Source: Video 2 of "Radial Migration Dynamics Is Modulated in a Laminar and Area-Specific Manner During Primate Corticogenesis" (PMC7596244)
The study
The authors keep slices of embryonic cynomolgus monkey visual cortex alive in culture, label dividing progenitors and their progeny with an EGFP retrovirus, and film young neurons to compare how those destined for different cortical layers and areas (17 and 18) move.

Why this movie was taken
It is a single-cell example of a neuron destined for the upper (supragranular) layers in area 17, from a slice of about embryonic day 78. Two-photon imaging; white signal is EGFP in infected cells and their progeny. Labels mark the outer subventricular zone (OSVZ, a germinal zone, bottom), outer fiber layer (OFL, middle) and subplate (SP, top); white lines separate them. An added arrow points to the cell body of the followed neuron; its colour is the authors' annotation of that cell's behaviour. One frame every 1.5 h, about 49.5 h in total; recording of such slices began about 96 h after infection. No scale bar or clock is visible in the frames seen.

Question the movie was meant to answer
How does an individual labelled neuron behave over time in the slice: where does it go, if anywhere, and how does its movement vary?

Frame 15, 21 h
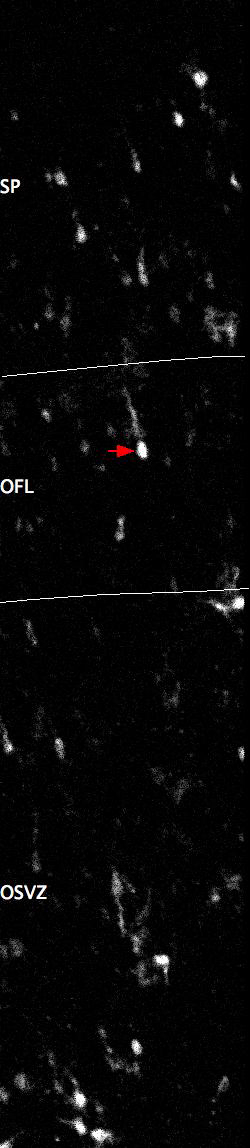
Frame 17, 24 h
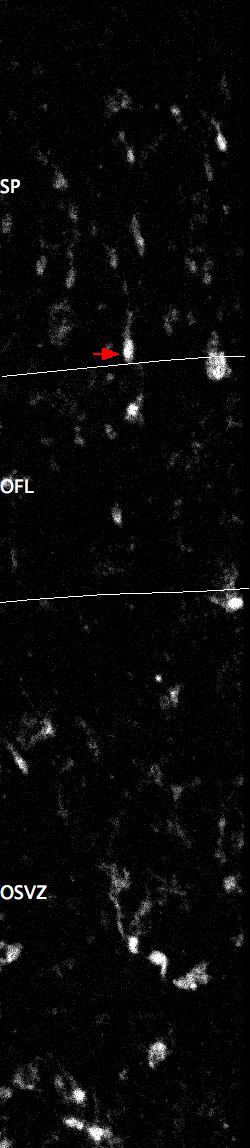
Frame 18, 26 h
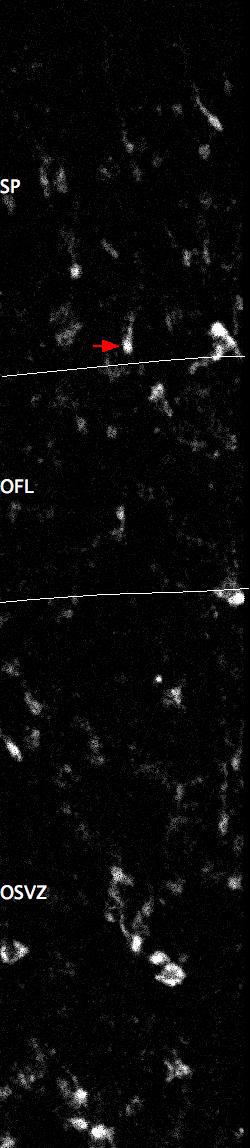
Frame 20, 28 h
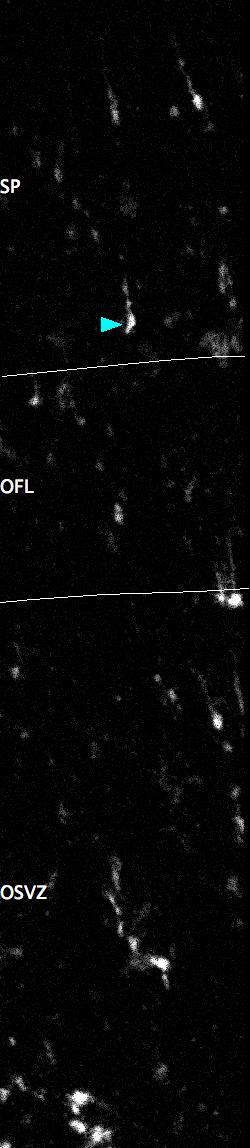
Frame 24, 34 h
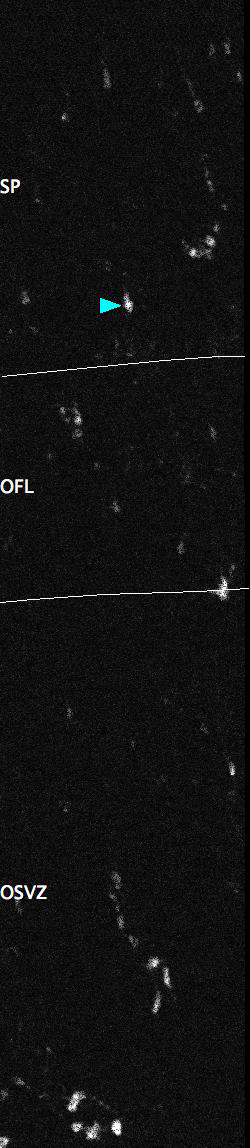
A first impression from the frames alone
Stalls of about 12 h or more occur in all three layers, so the long pause is not special to the lower SP. Seen: the followed neuron nearly stands still at 24–36 h in the lower SP. An outer SP neuron advances from 21 to 27 h, then appears to keep the same position until 48 h, about 21 h, with an outward process visible in many frames. An upper OSVZ neuron moves until 36 h and then holds its place to 48 h. The OFL neighbor is nearly fixed from 21 to 33 h. Other neurons move past these depths in the same hours. Inference: a multi-hour stationary state that each cell enters on its own schedule may be a general part of this migration, with layer signals only biasing it. This changes how the authors' single marked pause should be read. Identity between frames is inferred from position.

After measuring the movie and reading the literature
Long stalls outside lower subplate, not alike
In one slice of fetal monkey cortex, three young neurons that had been climbing stopped for about 12 to 21 hours, one in each of three layers, but they stopped in visibly different states and none of the three was seen to start again.

Three of three neighbours named by the first reader stop for 12 hours or more, one in each layer; none is seen to resume. What could not be tested comes first: depth, cell health, pause lengths by layer against a density-matched null (attempted, no output), and the later fate of two of the three cells, which lie outside Video 1.

Young upper-layer neurons climb through monkey fetal cortex in jumps. The outer subplate cell climbs until 27 h and then stays within about 15 pixels to 48 h, drifting slightly backward, with an outward process nearly throughout. The upper germinal-zone cell moves until 36 h and holds for the last 12 h. The fiber-layer cell climbs with a long process, stops at 21 h and holds for 13.5 h. A blind search found all three and none after random shifts, which is a weak null. Net vertical drift is near zero.

Several measurements go against the reader's account. The followed cell creeps 45 pixels over 24-36 h, with one tight hold of about 3 h. Under a limit like the paper's, only parts of the three stalls qualify, and the followed cell misses it too, so my scale and single-pixel positions are coarse. The fiber-layer cell loses its process by about 22.5 h, becomes compact and is absent at 36 h. The germinal-zone cell becomes plump with a short or forked process. Only one of three looks like a paused bipolar neuron.

Video 1 is the same recording, shifted by 22 frames (correlation 0.91-0.93; 0.73 in a noisy frame). It shows the same fiber-layer cell, so it confirms but does not repeat it. Two subplate cells outside the overlap hold for about 21 h; one of them dims and vanishes. No clean second fiber-layer case was found.

So long stops are not confined to the lower subplate in this slice, for these cells. That they share one self-timed state is not shown. Variable stop-and-go migration, mixed with decline or departure from view, explains them best.

The paper already reports pauses in migrating neurons, weighs pausing in fiber layer and subplate, and gives 24-40 h pre-migratory pauses. I saw Figures 2 and 3 and the supplement text, not the images of Figures 1 and 4. The possible novelty, arrest part-way with a changed leading process, rests on two cells.

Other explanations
1) Replacement by other cells: against, one bright soma with the same tilted process in frames 19-33 for SP; less secure for OSVZ, which shifts ~20-35 px per step in frames 23-25. About 8% SP, 20% OSVZ.
2) OFL cell died, lost polarity, or left the imaged depth: for, process lost, compact soma, abrupt absence in both movies, which show the same recording; against, 13.5 h of steady brightness and no clear fragments. A fast jump is also possible. Some form of this about 65%; which form is untested.
3) OSVZ cell is a progenitor or non-neuronal: for, forked plump shape and many static OSVZ objects; against, it climbed first. About 30%.
4) Stage drift or display artefact: against, near-zero net vertical drift and independently moving neighbours. Under 3%.
5) Culture decline as a contributor: no in vivo control; against, the followed cell still moves at 37-48 h. About 20%.

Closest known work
Nearest opened: PMC7596244 (source). Same slices; reports saltatory pauses in migrating neurons and 24-40 h pre-migratory pauses. Left as new: individual stalls of >=12 h in OFL and OSVZ cells that had already been climbing, with a changed shape (2 cells).
PMC3904877 (opened, pause terms only): mouse radial velocities, no pause lengths returned.
Abstracts only, so leads: PMC4231986, mouse multipolar cells lose directed movement in the intermediate zone and then resume; PMC5847171, interneuron pausing under intrinsic control; PMC11239934, subplate matrix and multipolar-to-bipolar change, a layer-based rival. The literature search was limited, so absence of a report is not established.

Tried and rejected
Locating the main movie in Video 1 failed at first because templates used parts outside the overlap; noisy-frame timing and a left-edge template solved it. The density-matched layer comparison gave no output. Raw Video 1 chain counts (65 SP, 22 OFL, 191 OSVZ) are not compared by layer: areas and cell types differ, late frames are noisy. Inspected candidates at y 606, x 267; y 686, x 68; y 545, x 166 looked like several cells, round objects or noise and were rejected, so independent OFL support is nil. Registration at the OFL border was unreliable.

